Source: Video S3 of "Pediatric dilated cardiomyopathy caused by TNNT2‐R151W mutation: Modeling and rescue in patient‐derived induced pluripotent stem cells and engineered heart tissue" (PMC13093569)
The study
The authors made induced pluripotent stem cells (iPSCs) from two unrelated children with dilated cardiomyopathy (DCM1 and DCM2), both heterozygous for TNNT2-R151W (cardiac troponin T). They compare cardiomyocytes and engineered heart tissues (EHTs) from these lines with those from the same lines overexpressing wild-type TNNT2 (wtTNNT2-OE).

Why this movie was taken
It is one of four videos of EHT contraction, covering R151W and wtTNNT2-OE tissues from both patients. The caption does not say which is which; Video S3 may be a DCM2 tissue, possibly R151W, but this is unsure. Each EHT is differentiated cells in a fibrin/Matrigel gel cast around flexible PDMS pillars (1.2 mm diameter, 6.5 mm apart), recorded on day 14 under 1 Hz electrical stimulation. The view is greyscale transmitted light, single panel, with no fluorescent marker shown. The paper gives 3.79 µm per pixel for its recordings; the frame interval is not stated. Pillar movement is used to calculate force.

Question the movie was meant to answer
How does this tissue move under pacing, how far, and how regularly?

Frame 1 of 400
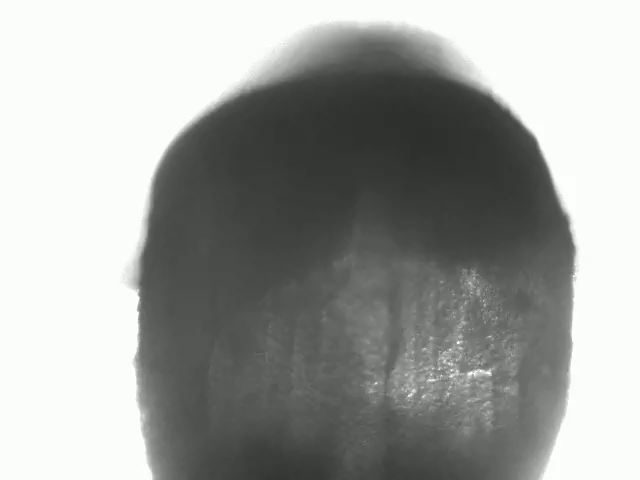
The tissue is a strip of patient-derived cardiomyocytes that has remodelled its fibrin/Matrigel gel into a dense band looped around flexible PDMS pillars. Each 1 Hz pulse should depolarise the electrically coupled cells and raise cytosolic calcium. Calcium binding to troponin C then acts through troponin T, which ties the troponin complex to tropomyosin, to expose actin to myosin. Sarcomeres shorten together and bend the pillars inward; as calcium is pumped away, the tissue relaxes and the elastic pillars pull it back. Many DCM mutations in thin-filament proteins lower calcium sensitivity and shortening (PMC7473929), so R151W could weaken this step. Extra wild-type troponin T might displace the mutant protein, as it appears to in mice carrying another troponin T mutation, R141W (PMC5147943). Which version this tissue carries is unknown, so its motion alone cannot settle that.

Here the tissue is compacted and intact: its smooth, rounded end is thick enough to block most light, probably where it wraps a pillar, while a thinner or less dense region transmits light and shows streaks running along the apparent long axis. Those could be aligned cells and matrix or pillar surface. A small flap of looser material on one margin gives a landmark. At 3.79 µm per pixel, if the video is unscaled, the band is about 1.6 mm wide, a plausible fit around a 1.2 mm pillar. One frame cannot tell rest from contraction, so this outline serves only as the reference for later displacement.

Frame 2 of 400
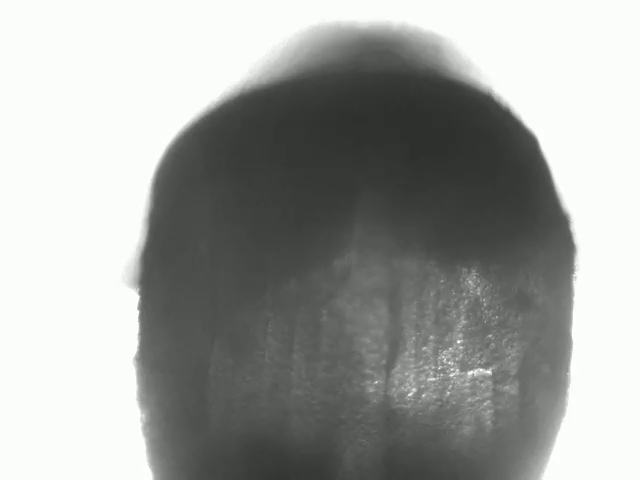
The tissue is already relaxing: between these two frames the rounded end and the interior grains move outward, away from the body of the band, by just under one pixel (about 3 µm if unscaled). The movement runs the same way in the dense end, the shoulder and the streaked region, and is somewhat larger on the flap side, so it belongs to the whole end and is more than local texture flicker.

The cardiomyocytes are therefore probably in the relengthening phase of a beat that began before the recording. Calcium is presumably leaving troponin and being pumped back into the sarcoplasmic reticulum, tropomyosin is covering actin again, cross-bridges are detaching, and the bent pillar is pulling the loop back out. The peak was not filmed, so the size of this beat cannot be given, and with the frame interval unknown the speed of this step says nothing firm about relaxation rate, pacing or genotype.

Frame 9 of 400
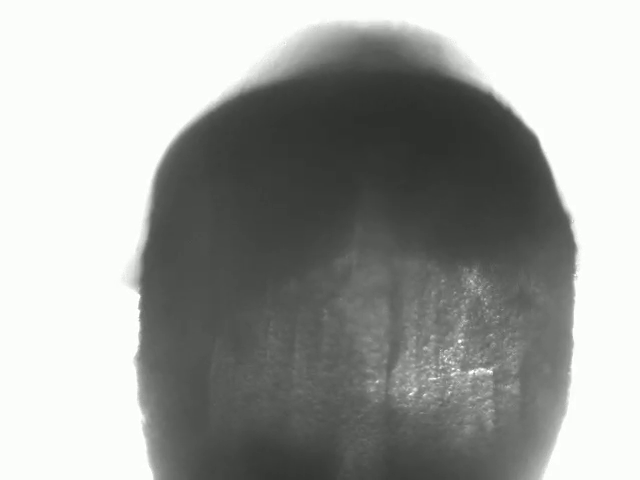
The tissue finishes relaxing by about frame 6 or 7. The end moves outward by a further half pixel or so and then stops, while the whole loop swings sideways by about one pixel, away from the flap side (roughly 2 µm and 4 µm if unscaled). The grains, shoulder and flap share the sideways swing, so the end is moving largely as one body.

Most cross-bridges have therefore probably let go, and the pillar has recoiled to where its bending balances the band's passive tension. The sideways return outlasts the axial one, which suggests that the pillar or the two arms of the loop do not unload evenly. The axial position is now flat, as expected when cytosolic calcium has fallen low enough for tropomyosin to block most myosin sites. Because the tissue has moved and then settled, a fixed contracture throughout does not fit.

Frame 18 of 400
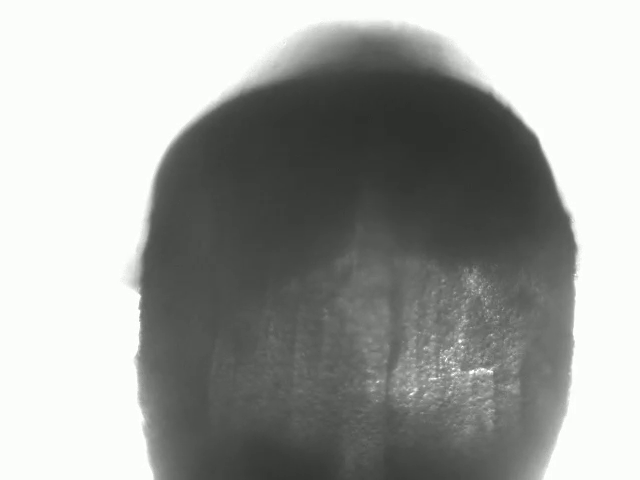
The tissue rests between beats. Through frame 18 the rounded end and the grains hold their axial positions to within a tenth of a pixel, so the cardiomyocytes show no shortening or relengthening along the band. Only a slow sideways creep of under half a pixel remains, probably the tail of the loop swinging back. The interior shows no stretching or bunching, which local shortening without pillar bending should have produced.

This is most simply diastole: calcium is probably low, few cross-bridges are attached, and passive tension alone loads the pillar. The pause follows a completed relaxation and stays flat, so it does not look like a plateau at peak force or a slow relaxation tail. How long it lasts in seconds, and whether the next beat comes on time for 1 Hz pacing, cannot yet be judged.

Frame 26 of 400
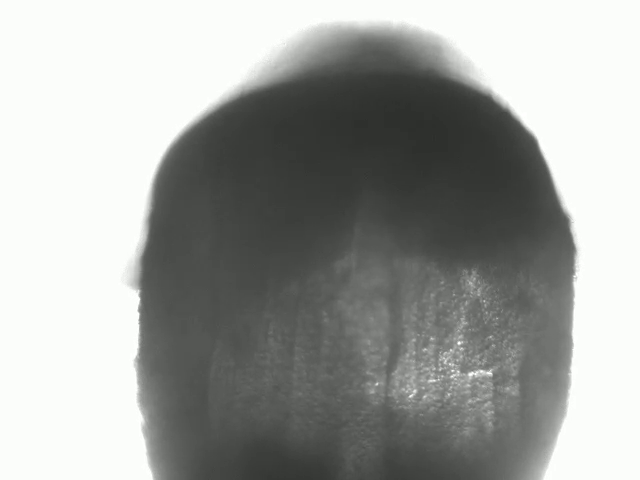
The tissue starts a beat. From about frame 20 the rounded end, shoulder and grains move together toward the body of the band, reaching about two pixels by frame 26 (7 to 8 µm if unscaled). The flap-side interior travels further, about 2.5 pixels, and the whole end begins to swing toward the flap side.

The change from rest to nearly full displacement takes only about six frames, the fast coordinated rise expected when an action potential releases calcium through a coupled tissue and cross-bridges recruit together against the pillar. Unequal travel on the two sides argues against simple stage vibration, which would shift everything equally, and suggests that the flap-side arm pulls harder or gives more. The pull is real but small: the pillar end shifts by less than one percent of the band's 1.6 mm width.

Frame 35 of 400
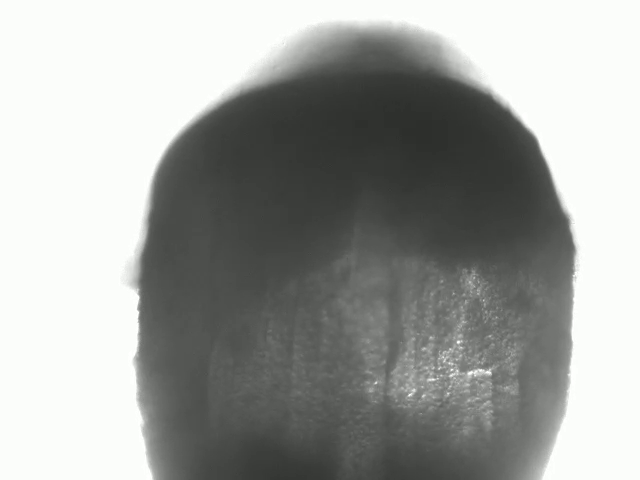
The tissue passes the peak of its beat and relaxes. The end reaches its furthest point toward the body of the band near frame 29, about 2.2 pixels (8 µm if unscaled), and by frame 35 it has come back more than halfway. The sideways swing toward the flap side peaks later, around frame 32, at about 1.6 pixels, so the end traces a small loop and does not move straight in and out.

The cardiomyocytes have therefore probably gone from peak cross-bridge force to falling calcium and relengthening within a few frames, with the pillar pulling the loop outward. A plateau of force is not visible. The lag of the sideways motion may mean that the two arms of the loop reach or lose force at slightly different times, or that the pillar tilts as it recoils. The beat shows that the muscle can be excited and can bend its support slightly; one beat says nothing yet about rhythm or capture.

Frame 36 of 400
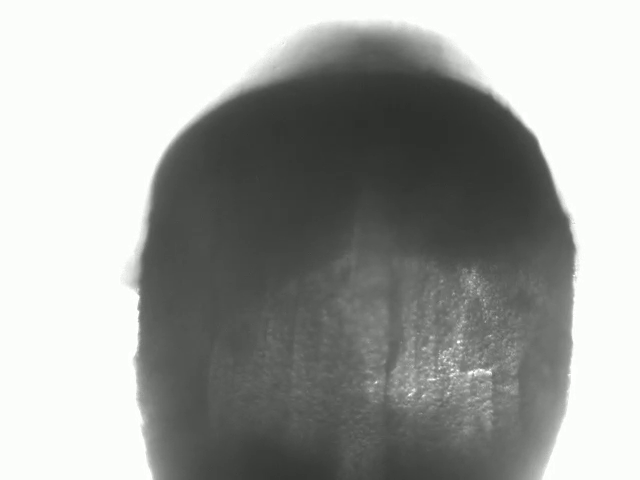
The tissue goes on relaxing from frame 35 to 36, with the end moving outward by about a third of a pixel (1 µm if unscaled) in the shoulder, the grains and the flap-side interior alike. The step would be too small to trust alone, but it continues the outward movement that began after the peak near frame 29.

Cross-bridges are therefore probably still detaching as calcium falls, and the pillar is still unloading. The end also remains displaced toward the flap side by more than a pixel, so the loop has further to swing back before it reaches its resting position.

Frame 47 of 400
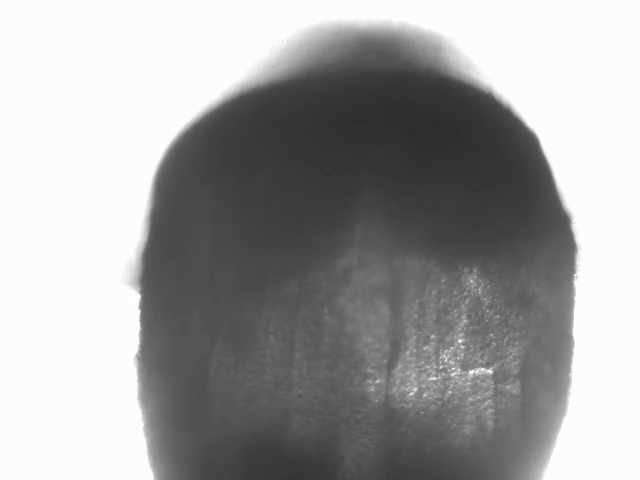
The tissue completes its relaxation. The end moves outward by the remaining 0.8 pixel by about frame 41, and the loop swings back from the flap side by about 1.3 pixels (5 µm if unscaled), reaching its resting place near frame 46. Both margins and the interior share the swing, so the loop moves as one body without narrowing.

The cardiomyocytes have probably returned to low calcium, with the pillar's recoil again balanced by passive tension alone. The axial movement lasts about 20 frames from onset to end, with a rise of about 7 frames and a slightly slower fall. The sideways return takes longer, perhaps because the pillar and loop settle elastically after active force has gone. The end comes back to where it lay before the beat, so this contraction leaves no visible resting tone behind.

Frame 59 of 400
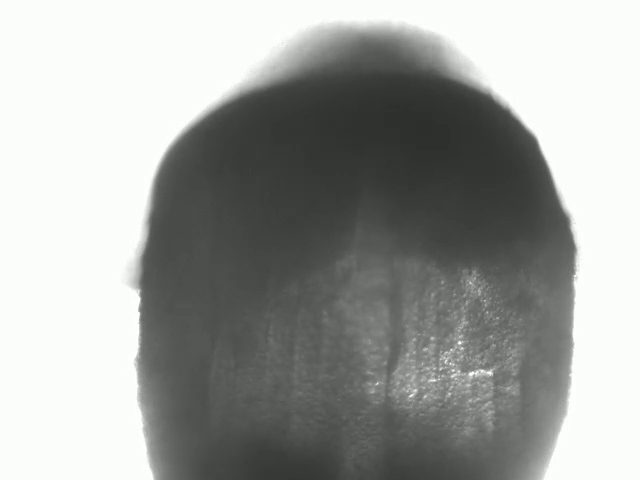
The tissue rests until about frame 53 and then begins another beat. By frame 59 the rounded end and grains have moved about 1.7 pixels toward the body of the band (6 µm if unscaled), and the flap-side interior about 2.4 pixels. The swing toward the flap side is only starting.

This upstroke repeats the one that began near frame 20: the same rapid rise, the same larger travel on the flap side and the same delayed sideways motion. The cardiomyocytes are therefore probably being recruited together again, with calcium uncovering actin and cross-bridges pulling on the pillar. The two onsets lie about 34 frames apart. If one pulse drives one beat at 1 Hz, the camera would be running at about 34 frames per second, but a spontaneous rhythm at some other rate would look the same.

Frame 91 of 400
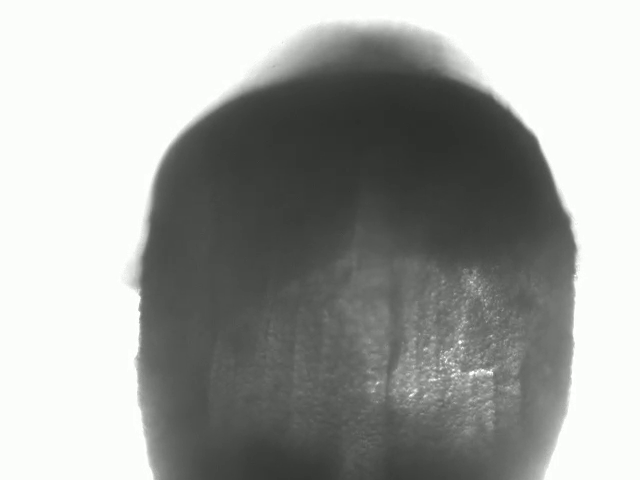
The tissue completes one beat and starts the next. The end reaches its furthest inward point near frame 63, about 2.3 pixels (9 µm if unscaled), returns to its resting axial position by about frame 74, stays flat for over ten frames, and moves inward again from about frame 89. At frame 91 it is roughly halfway up this new contraction, which is why it lies close to its frame 59 position.

The onsets now fall near frames 20, 54 and 89, a steady spacing of about 34 to 35 frames. The cardiomyocytes therefore seem to be driven by one regular source, either the pulses or a pacemaker within the tissue. Between beats the end returns to the same level, so calcium removal and cross-bridge detachment are probably complete enough for full axial relengthening at this rate, and the gel is neither slipping nor compacting further.

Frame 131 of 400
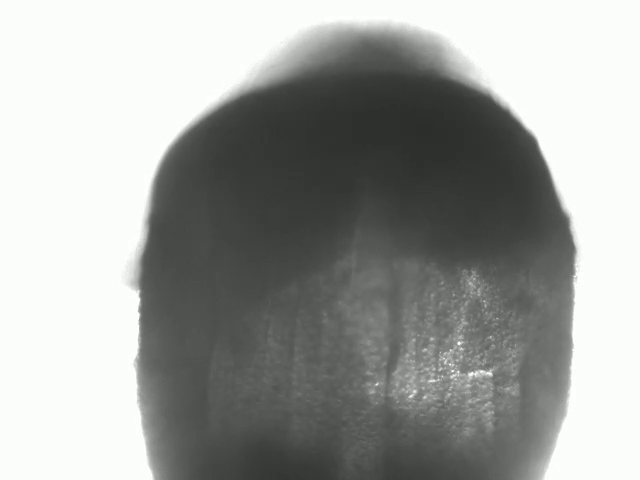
The tissue relaxes from one beat and contracts in the next. The end peaks inward near frame 98, is back at rest by about frame 108, pauses, and moves inward again from about frame 123. By frame 131 it is close to its furthest point, about 2.1 pixels from rest (8 µm if unscaled).

The rhythm holds at about 35 frames per beat, and the displacement matches the earlier beats to within about a tenth. The cardiomyocytes are therefore being activated evenly, without a skipped beat, an alternating strong and weak beat or a fade in strength. Small but constant movement points to low force at this end every time, and not to intermittent excitation. Weak thin-filament activation by R151W would suit this, as would few or poorly aligned cardiomyocytes or a stiff support, and the movie does not separate them.

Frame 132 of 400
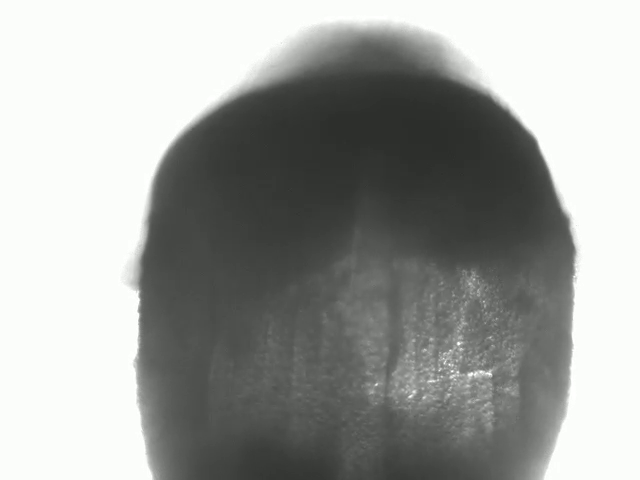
The tissue reaches about its peak contraction between frames 131 and 132. The end moves toward the body of the band by only another quarter to half a pixel, so axial shortening is nearly spent, while the loop swings toward the flap side by about half a pixel (2 µm if unscaled).

Cross-bridge pull and pillar recoil are therefore briefly close to balance along the band: calcium activation has probably stopped adding force, and detachment has not yet taken over. The sideways motion is still running because it trails the axial motion by a few frames, as in earlier beats. The near stillness here is the turning point of a beat and not rest.

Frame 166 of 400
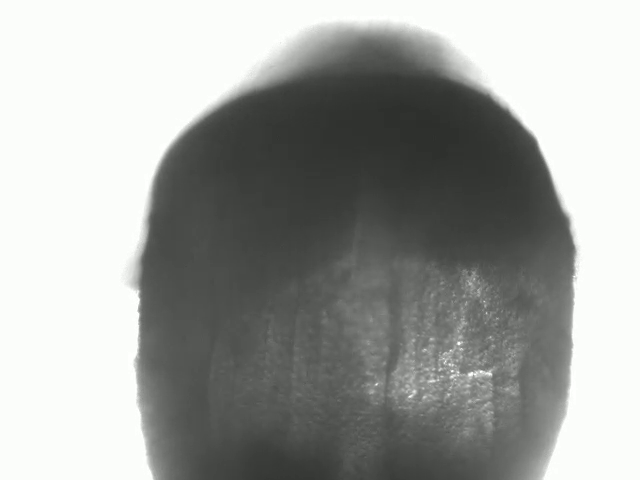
The tissue completes a whole beat cycle in this interval. After a peak near frame 133 the end returns to rest by about frame 145, pauses, and contracts again from about frame 158. At frame 166 it is once more within a fraction of a pixel of its furthest inward position, so the two compared frames look alike because they fall at almost the same phase.

The cardiomyocytes again shorten together, release fully and rest before the next activation. Onsets near frames 20, 54, 89, 123 and 158 keep a spacing of 34 to 35 frames, with about 2.3 pixels of axial movement each time (9 µm if unscaled). Such even timing favours a steady driver over chance vibration. It does not show whether the driver is the 1 Hz stimulus or a pacemaker in the tissue, because neither a clock nor a stimulus mark is visible.

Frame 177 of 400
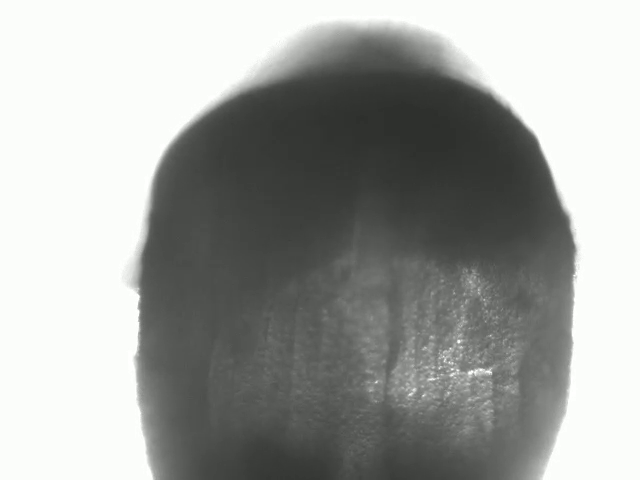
The tissue passes its peak near frame 168 and relaxes. By frame 177 the rounded end and the grains have moved outward together by nearly 1.8 pixels (7 µm if unscaled), and the flap-side interior by about 2.2 pixels, so most of the axial recoil is done.

Calcium is presumably falling, tropomyosin is blocking actin again, and the pillar is drawing the loop back as cross-bridges detach. The end is still displaced sideways toward the flap side by almost a pixel, because the swing trails the axial movement in this beat as in the others. The relengthening is smooth, without a second rise that would suggest an extra beat or an after-contraction.

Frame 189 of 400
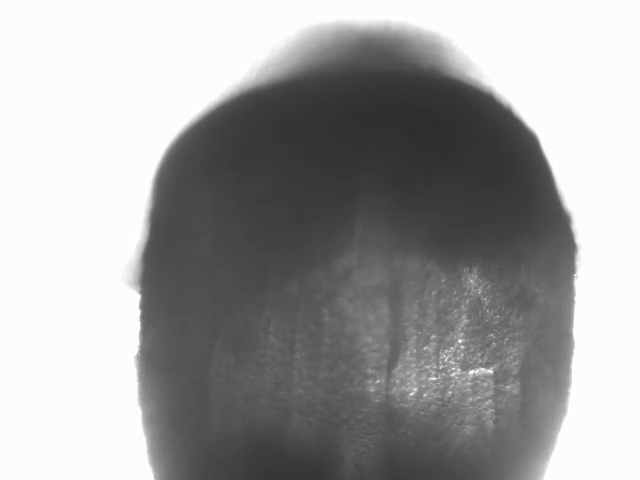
The tissue finishes relaxing and rests. The last half pixel of axial recoil is over by about frame 180, and the loop swings back from the flap side by about 1.1 pixels (4 µm if unscaled), mostly by frame 186. The flap, ledge and shoulder share this return, and the band neither widens nor narrows.

The cardiomyocytes are by then probably at low calcium with few cross-bridges attached. The sideways motion continues after the axial motion has stopped, so it is more likely elastic settling of the pillar and loop, or slightly slower release in one arm, than a new contraction. The same late swing followed the earlier beats, which makes it part of the beat and not an isolated disturbance.

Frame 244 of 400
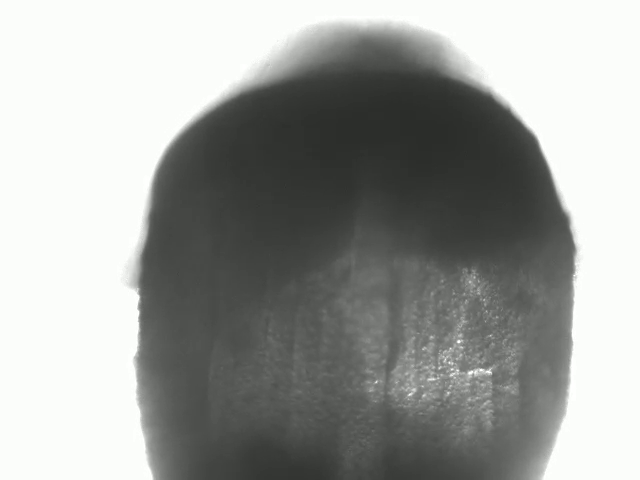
The tissue beats twice in this interval. Contractions begin near frames 193 and 226, peak near 202 and 236, and each returns the end to its resting axial position; at frame 244 the second is most of the way through relaxation, with the loop still about one pixel toward the flap side. Each beat moves the end about 2.2 pixels along the band (8 µm if unscaled), with a sideways swing of about 1.6 pixels that trails it by three or four frames.

The cardiomyocytes keep the same timing, about 34 frames between onsets, and the same strength as before. The resting position and width are unchanged, so the gel is not compacting and resting tone is not building up. The flap-side interior keeps travelling further than the opposite side, so the small elliptical path is a lasting property of this loop, probably from unequal arms or a tilting pillar.

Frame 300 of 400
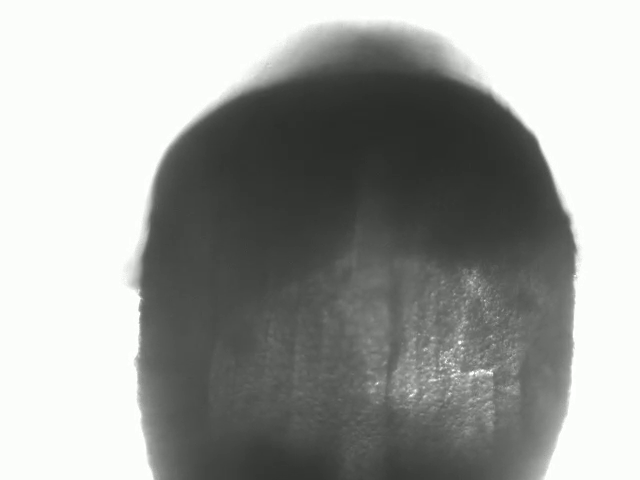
The tissue completes one more beat and starts another. It contracts from about frame 261, peaks near 271, is back at rest by about 282, and begins to move inward again near 296. At frame 300 the end has covered about 1.3 of its usual 2.3 pixels (5 of 9 µm if unscaled), and the sideways swing is only starting. This early phase explains why the flap and ledge lie closer to their resting positions than at frame 244, while the end itself lies further in.

Calcium is presumably rising and cross-bridges are recruiting at frame 300. The spacing of 34 to 35 frames has now held for nine onsets without a missed or extra beat. Outline and width stay the same between beats, so the cardiomyocytes relax fully and neither remodelling nor rising tone is apparent.

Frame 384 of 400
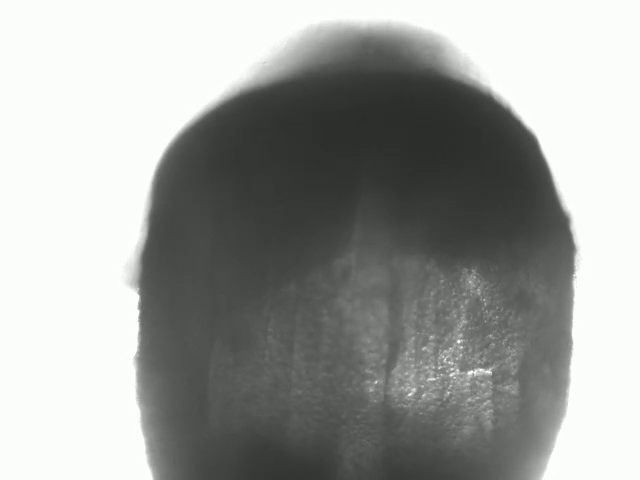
The tissue goes through three contraction peaks, near frames 305, 340 and 374, and by frame 384 is most of the way through relaxing from the last. Each moves the end a little over two pixels along the band (8 to 9 µm if unscaled) with the same delayed swing toward the flap side, which still shows at frame 384 as an offset of nearly one pixel.

The cardiomyocytes therefore keep their rhythm and strength late in the recording, with no sign of fatigue, fading excitation or alternation between beats. The end comes back to within about a quarter of a pixel of its earlier resting position, so relaxation remains essentially complete and the pillar carries no obvious extra load. The regularity shows a healthy excitation rhythm at the tissue scale; the small displacement is the weak part, whether from thin filaments, muscle content or the support.

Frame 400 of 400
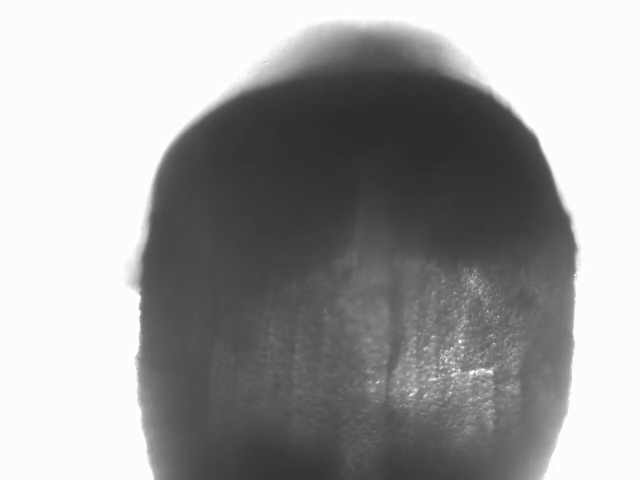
The tissue finishes its last full beat, rests, and appears to start another. The axial recoil is over by about frame 386, and the loop swings back from the flap side by about 1.3 pixels overall (5 µm if unscaled), mostly by frame 392. In the final two frames the end moves about a third of a pixel inward again, some 34 frames after the previous onset, so this is probably the first shortening of a new beat.

Across the movie the cardiomyocytes have contracted regularly every 34 to 35 frames, each time bending the support a little and releasing it fully, with no lasting change in width, tone or compaction. Displacement at this end stays near 9 µm, which is small for a band this wide. Weak thin-filament activation, sparse or poorly aligned muscle or a less mobile part of the pillar could each explain that, and the frames do not identify the genotype or prove that each beat answers a pulse.

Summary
The tissue beats weakly but very regularly throughout the movie. It is finishing a relaxation at frame 1, contracts to a peak 11 times, near frames 29, 63, 98, 133, 168, 202, 236, 271, 305, 340 and 374, and is probably starting a twelfth contraction at frame 400. In each beat, calcium presumably binds troponin, tropomyosin uncovers actin, and cross-bridges shorten the band against the pillar; calcium removal and pillar recoil then restore it. The end moves about 2.3 pixels along the band (9 µm if unscaled) and about 1.6 pixels (6 µm) toward the flap side, and returns to the same axial position to within about a quarter pixel, so resting tone does not visibly build up. Different regions move by different amounts, with a rest between beats, which makes stage vibration unlikely.

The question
The movie answers how this end moves, how far and how regularly. Beats are 34.6 frames apart on average (spread about 0.4 frame), with none missed or extra, and their size varies by about 5%. The axial movement lasts about 20 frames, with a rise of about 7 and a fall of about 8. The outline at the sloping shoulder dips 4 to 8 pixels, but the slope turns sideways motion into apparent dip; the true axial movement there is about 2 pixels. One-to-one capture at 1 Hz is not shown. If each pulse gives one beat, filming ran at about 34.6 frames per second, but the three companion videos all beat every 40 frames. If all four share a frame rate and those three follow 1 Hz, this tissue beats at about 1.16 Hz, faster than the stimulus. Force and genotype cannot be read from this end alone.

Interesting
First, the beat interval differs from that of the companion tissues (34.6 against 40.0 frames). This tissue may be driven by its own pacemaker cells, which would override 1 Hz pacing if they fire faster, or the camera may have run more slowly here. I am confident of the difference and unsure of its cause. A stimulus marker and a recording before and during pacing at 1.5 Hz would settle it; it matters because force is meant to be compared at equal rates.

Second, the end traces a small ellipse: the sideways swing trails the axial movement by three to four frames and is still returning after axial relaxation ends. The flap-side interior also travels further along the band (about 3 pixels) than the opposite side (about 2). The two arms of the loop may pull unequally, or the pillar may tilt; this is a guess. Tracking both pillars and arms, with calcium imaging for activation order, would test it.

Third, the movement is small but complete. Two companion tissues move about 37 and 50 pixels per beat and the third about 3 to 6, although they are not framed identically, so the comparison is rough. Other troponin and tropomyosin DCM mutations reduced shortening and slowed relaxation in guinea pig cardiomyocytes (PMC7473929), and wild-type troponin T overexpression lessened disease in R141W mice (PMC5147943). Low movement here would suit an uncorrected mutant, but sparse or misaligned muscle would look the same. Sections stained for troponin T and sarcomere alignment, with force per muscle area at matched rate, would separate these.

